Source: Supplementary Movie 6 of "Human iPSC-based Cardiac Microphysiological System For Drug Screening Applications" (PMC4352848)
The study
The authors load cardiomyocytes made from human induced pluripotent stem cells into a small microfluidic device, where they form a 3D tissue, and test how the tissue responds to four drugs, using beat rate as the readout.

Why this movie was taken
It is the drug-treated half of a pair; Supplementary Movie 5 is the baseline before the drug. Here the tissue has been exposed for 30 min to 1 µM isoproterenol, a β-adrenergic agonist, in serum-free medium. Drug tests were done at least 5 days after loading. It is a transmitted-light movie with no fluorescent marker, so grey levels do not report any molecule. Single panel: a long central cell chamber holding the tissue, a media channel on each side, and rows of 2 µm wide microchannels joining them, which let nutrients and drug reach the tissue. The methods give 10–20 frames per second for drug recordings; the exact rate of this file is not stated. No clock or scale bar is visible.

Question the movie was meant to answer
How does the tissue move after 30 min in this drug, and how often and how regularly does it beat?

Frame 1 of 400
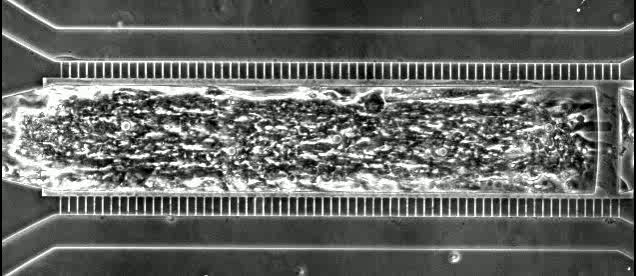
Human iPSC-derived cardiomyocytes have packed into a continuous strip of heart-like tissue that fills most of the central chamber. Phase-bright and dark streaks run mostly along the chamber's long axis, suggesting that the cells are elongated and aligned so that their shortening would add up lengthwise. At the tapered end the texture is more granular and the tissue ends in a bright, rounded border, so cells there are probably less ordered and freer to move. The fences of 2 µm channels are too narrow for cell bodies but pass nutrients and drug, much as capillary walls separate blood from muscle.

In such tissue, spontaneously depolarising cells generally set the rhythm, gap junctions spread the action potential, and calcium entry triggers calcium release and sarcomere shortening. Isoproterenol, present for 30 min, activates β-adrenergic receptors and raises cAMP. In other cardiac preparations this speeds pacemaking, and PKA increases calcium cycling and hastens relaxation. The movie tests whether this tissue beats accordingly, and how regularly; comparison with the baseline movie is needed to attribute any change to the drug.

The tissue looks intact and cohesive here, but one still cannot tell whether it is relaxed or contracting, so this frame serves only as a positional reference.

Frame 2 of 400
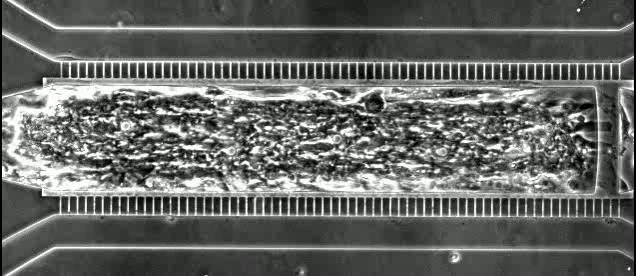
The tissue relaxes during this single step, so the first frame caught it late in a beat. The granular cells at the tapered end slide back outward, the streaks on that side of the strip follow, and cells in the blunt half move slightly the opposite way, so both halves lengthen away from the middle. The dark cell cluster at the tissue margin and the fixed microchannels hold still, so this is tissue recoil and not stage drift.

The travel is small, about one hundredth of the chamber's width at the tapered end. If the file keeps the 10–20 frames per second given in the methods, it took at most about 0.05–0.1 s. Relaxation this brisk would need calcium to be cleared quickly by SERCA and sodium–calcium exchange so that cross-bridges let go, and titin, matrix and the attachments to push the cells back. PKA under isoproterenol would be expected to help by relieving phospholamban's brake on SERCA, but the frames report motion only. Rate and regularity cannot be judged until successive beats are seen.

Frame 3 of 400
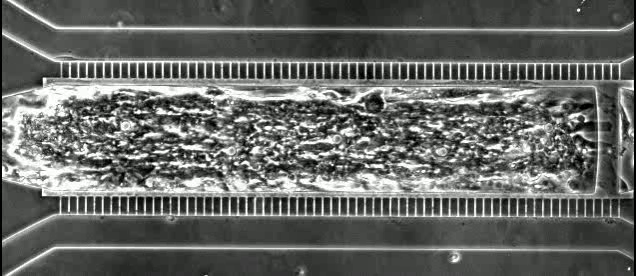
The cardiomyocytes are now mechanically quiet. A small round cell within the tissue, the dark cell at its margin and the lengthwise streaks between them keep their spacing from one another and from the fixed microchannel fence, so neither local shortening nor a passive tug from contracting neighbours can be resolved. At most a faint settling remains toward the tapered end.

Because the tissue lengthened in the step before, this stillness is the rest that follows a beat and not a pause at peak shortening. SERCA and sodium–calcium exchange would have lowered cytosolic calcium by now, and few cross-bridges would be cycling. Pacemaker depolarisation could be under way, since it moves nothing. At the stated recording rates only about 0.05–0.1 s has passed since the last frame, and even a heart tissue sped up by isoproterenol rests that long, so this says nothing yet for or against a drug effect.

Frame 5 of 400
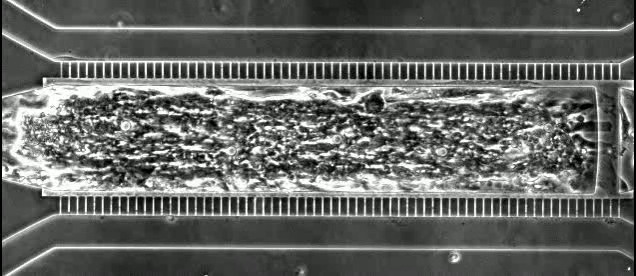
The cardiomyocytes shorten again, and both ends of the strip are drawn toward its middle. The tapered end travels furthest, with its rounded border and the granular texture behind it moving inward in the last recorded step, while cells near the blunt end move the opposite way by less than half as much. The round cell farther inside moves only slightly and the dark margin cell and microchannels stay put, so this is contraction and not stage drift.

Underneath, an action potential has probably opened L-type calcium channels and triggered calcium release, allowing myosin to pull. A strip that shortens along its length moves most at its ends, where the shortening of all the cells behind adds up, and least near its centre. The larger travel at the tapered end therefore need not mark the pacemaker site; that end may simply be less restrained. Both ends move within the same frame, so no direction of spread can be read. This upstroke follows the relaxation at the start of the recording, so a second beat is under way, but one interval does not give the rate or isoproterenol's effect.

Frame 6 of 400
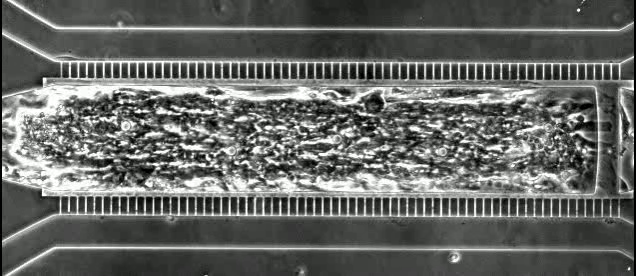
The contraction has now reached the inner part of the strip while its ends are already letting go. The tapered border has backed outward and the cells at the blunt end have mostly returned, whereas the streaked cells between the tapered end and mid-strip, and those on the blunt side of centre, have moved further toward the middle than one frame earlier. The dark margin cell and the microchannels stay almost fixed, so this is deformation within the tissue, not stage movement.

The ends probably move early because nothing much holds them, and recoil early because the inner cells, still shortening, pull on them in series. Gap-junction coupling would probably excite a strip this small in less than one recorded frame, so the lag is more likely mechanical than a slow electrical wave.

The tissue therefore passes peak shortening at its ends within about a frame. Upstroke and early relaxation share so few frames that contraction speed cannot be separated from relaxation speed, and no beat interval or isoproterenol effect can be read yet.

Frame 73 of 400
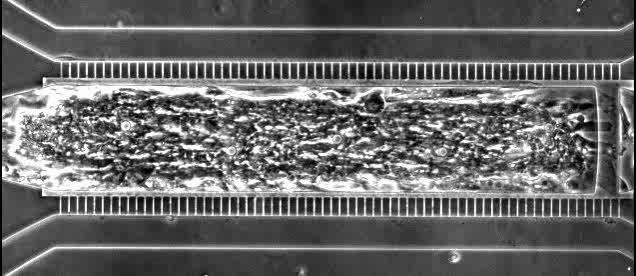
The tissue is beating repeatedly, and its architecture has survived many contractions. This frame falls late in a beat: the granular cells at the tapered end were drawn inward one frame earlier and are now sliding back, and the blunt end has already returned. Between beats the rounded border, the small round cell behind it and the dark margin cell come back to essentially their earlier places, with no lasting retraction, tearing or detachment.

Recovery after each shortening probably reflects calcium removal by SERCA and sodium–calcium exchange, cross-bridge release, and recoil of titin, matrix and the tissue's attachments. PKA phosphorylation of phospholamban under isoproterenol would be expected to speed this.

Beats so far have followed one another every four to five frames, without a missed one. That is roughly 0.24–0.48 s, or about 125–255 beats per minute, if the file keeps the stated recording rate. So few samples per beat cannot separate contraction speed from relaxation speed. A fast rhythm would fit β-adrenergic drive, but attributing the rate to the drug needs the baseline movie.

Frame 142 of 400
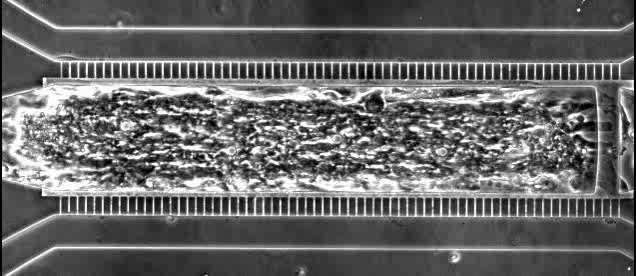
The tissue is still beating, at the pace seen earlier and with no sign of fatigue. This frame catches the upstroke of a beat, with both ends being drawn toward the middle after a rest of about two frames. About fifteen beats have passed since the last note, each four to five frames after the one before, and none was skipped. Between them the rounded border, small round cell and dark margin cell return to their places, so there is no lasting contracture or detachment from the walls.

A sustained rhythm needs membrane pacemaking and calcium reloading to keep up, and isoproterenol-driven cAMP would probably help both, though nothing here reports either. One frame is about a fifth of a cycle, so modest irregularity would be missed.

The rate of 125–255 beats per minute needs caution: its upper part is fast for human iPSC-derived cardiomyocytes, even with β-adrenergic drive, so this file was probably recorded at, or even below, the slow end of the stated frame rates.

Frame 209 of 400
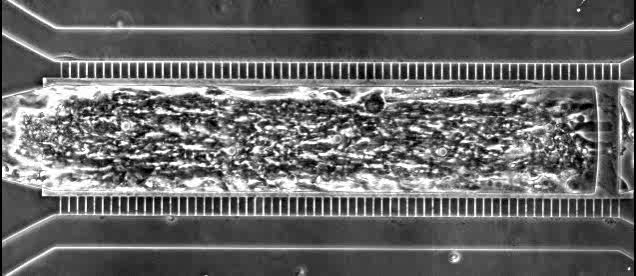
The tissue keeps beating at about the same pace, and its resting state is unchanged after about fourteen more beats. This frame is again late in a beat: the granular cells at the tapered end were pulled in one frame earlier and are now recoiling, while the blunt end is already back. At rest, the rounded border, small round cell and dark margin cell show no lasting shift, so the tissue relaxes between beats without building up residual shortening.

Every beat in this stretch follows the last by four to five frames, which is as even as this sampling can show. A single dominant pacemaker region entraining its neighbours through gap junctions would probably produce this, and both ends of the strip move together on each beat, although the site of origin is not visible.

At the stated recording rates this interval lasts only about 3–7 s. That is probably too short for β-receptor desensitisation to slow the rhythm noticeably, so a constant pace does not show that the isoproterenol response is sustained, and the movie alone cannot show that the drug set this pace.

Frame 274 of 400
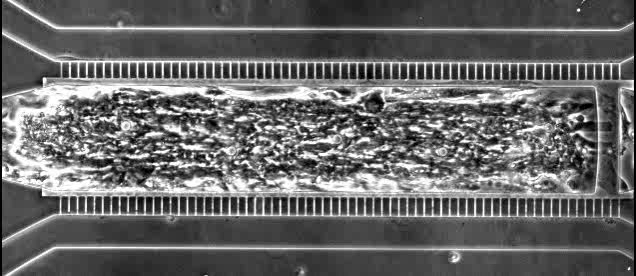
A smooth, rounded lobe begins to swell just outside the tissue's tapered border while the strip goes on beating. For most of the recording this spot held only a narrow dark notch between the border and the taper's wall. From roughly frame 225–250 the notch widens and its end rounds off. The bright tissue border beside it, the granular cells behind it and the small round cell keep their resting positions, so the contracting tissue itself is not retracting. The lobe could be a bleb or spreading edge of a loosely attached cell, or a fluid gap opening as cells there shift; unlabelled light cannot tell these apart.

The beat is unaffected. About fourteen more contractions came every four to five frames, each followed by full relaxation. In other cardiac preparations, strong β-adrenergic drive can overload the sarcoplasmic reticulum with calcium, and spontaneous release can then trigger extra beats or incomplete relaxation. Neither appears here, although an extra beat shorter than a frame would be missed. Calcium removal and ATP supply are therefore probably keeping up with demand, helped by nutrients arriving through the microchannels.

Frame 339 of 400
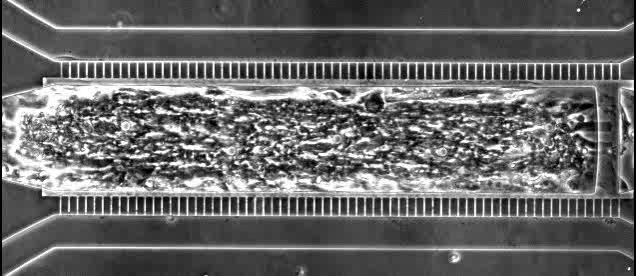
The lobe outside the tapered border has grown into a broad, rounded swelling, and its growth is now slowing, while the tissue beside it beats without interruption. It has taken over space previously held by bright streaks next to the border and has pushed or folded them aside. The resting tissue border and the small round cell have not shifted, so the change belongs to material outside the contracting strip, probably a loosely attached cell or a fluid gap, and its cause is not shown.

About fourteen more beats came every four to five frames. The small travel does not mean weak contraction. Cells along the side walls barely move, and those in mid-strip pull against neighbours that are also shortening, so much of their cross-bridge work probably becomes tension; only the less restrained ends, above all the tapered one, are visibly drawn in. β-adrenergic stimulation strengthens contraction in other heart preparations, but a stronger beat here might barely widen the motion. Beat interval is therefore the safer readout. Counting frames per beat in the baseline movie would reveal any change in pace, provided both files share the same frame rate.

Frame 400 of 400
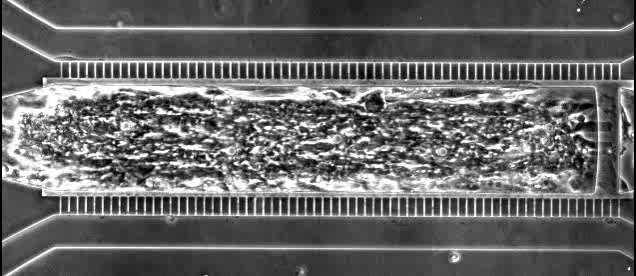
The tissue ends the recording at rest, having just completed another beat. Its ends were drawn inward two frames earlier and have recoiled, and the rounded border, small round cell and microchannels are where they were between earlier beats. The swelling outside the tapered border has all but stopped growing and has not reversed, and it has not disturbed the rhythm.

Counted through the whole recording, the tissue made about 85 beats, one every 4.7 frames on average, with every interval between about four and just over five frames. No beat was skipped and none was clearly early, so regularity is measured to within about a frame. The rhythm crept faster by about 3% from start to end, which is consistent with stable pacemaking and leaves no sign of fatigue; cAMP probably supports both depolarisation and calcium reuptake.

The movie shows a tissue that beats fast and evenly and relaxes fully in isoproterenol. Crediting the drug with a faster rate requires the baseline movie at the same frame rate.

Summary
Coupled human cardiomyocytes form an aligned strip held by the chamber and fed through microchannels. Pacemaking, calcium release and cross-bridge cycling presumably drive each beat. The recording opens late in a beat: the tissue relaxes between frames 1 and 2, rests to frame 4, shortens at frame 5 and keeps beating to frame 400. In each beat both ends are drawn toward the middle, the tapered end more than twice as far as the blunt end, and the inner strip follows a fraction of a frame later. Net shortening is under 1% of the strip's length, and cells along the side walls barely move, so much of the cells' work is probably spent as tension. The tissue returns to the same resting position after every beat. From about frame 225–250 a rounded lobe swelled just outside the tapered border while the tissue border stayed in place. Isoproterenol probably supports rapid pacemaking and calcium reuptake through cAMP and PKA, but neither was measured.

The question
The movie answers it up to the frame rate. The tissue made about 85 beats, one every 4.7 frames, with no skipped beat, no clear extra beat and no alternation of strong and weak beats. Intervals ran from 4.0 to 5.3 frames, only slightly more scatter than sampling a perfectly even rhythm at this rate would give, and the pace rose by about 3% over the recording. At 10–20 frames per second the rate would be about 128–257 beats per minute. The same group's drug-free movie of 55–80 beats per minute (Movie 3) shows a beat every 7.9 frames. If this file shares its frame rate, that rate is about 7–10 frames per second and the rate here about 90–135 beats per minute.

The baseline movie of the same tissue (Movie 5, matched by its round cells) shows 38 complete upstrokes, one every 10.4–10.5 frames. The tissue thus beats about 2.2 times faster in isoproterenol, if both files share a frame rate, and the authors describe the pair as an increase. Contraction and rest shortened together: the strip is contracted for about 1.6 frames per beat against 3.7, roughly a third of the cycle in both. The direction fits other human iPSC-derived heart tissue, where isoproterenol raised spontaneous rate from 20 to 68 beats per minute (PMC11666346). One before-and-after pair without a vehicle control cannot exclude other causes. A change in contraction strength is not shown, because end travel is similar in both movies and too sparsely sampled.

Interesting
First, the lobe outside the tapered border (growing fastest around frames 240–300, slowing by 340) does not belong to the beating strip, whose border and rhythm were undisturbed. A bleb or spreading edge of a loosely attached cell is possible, as is a fluid gap. Longer imaging with a membrane label and viability dye, with and without blebbistatin, would test this.

Second, the two ends start moving within a few hundredths of a frame of each other in the drug, with mid-strip about 0.2 frame later. That is what a nearly synchronous strip shortening toward its middle would do, so larger travel at the tapered end probably reflects weaker restraint and not earlier activation. Fast calcium or voltage imaging plus traction measurement would decide.

Third, β-adrenergic stimulation made other human iPSC-derived sheets alternate between strong and weak beats, probably through calcium overload of the sarcoplasmic reticulum (PMC11666346). No alternation appears here at a faster pace, but fewer than five frames per beat could hide a mild one. Recording at 100 frames per second with a calcium indicator would show whether this tissue has spare calcium-handling capacity.

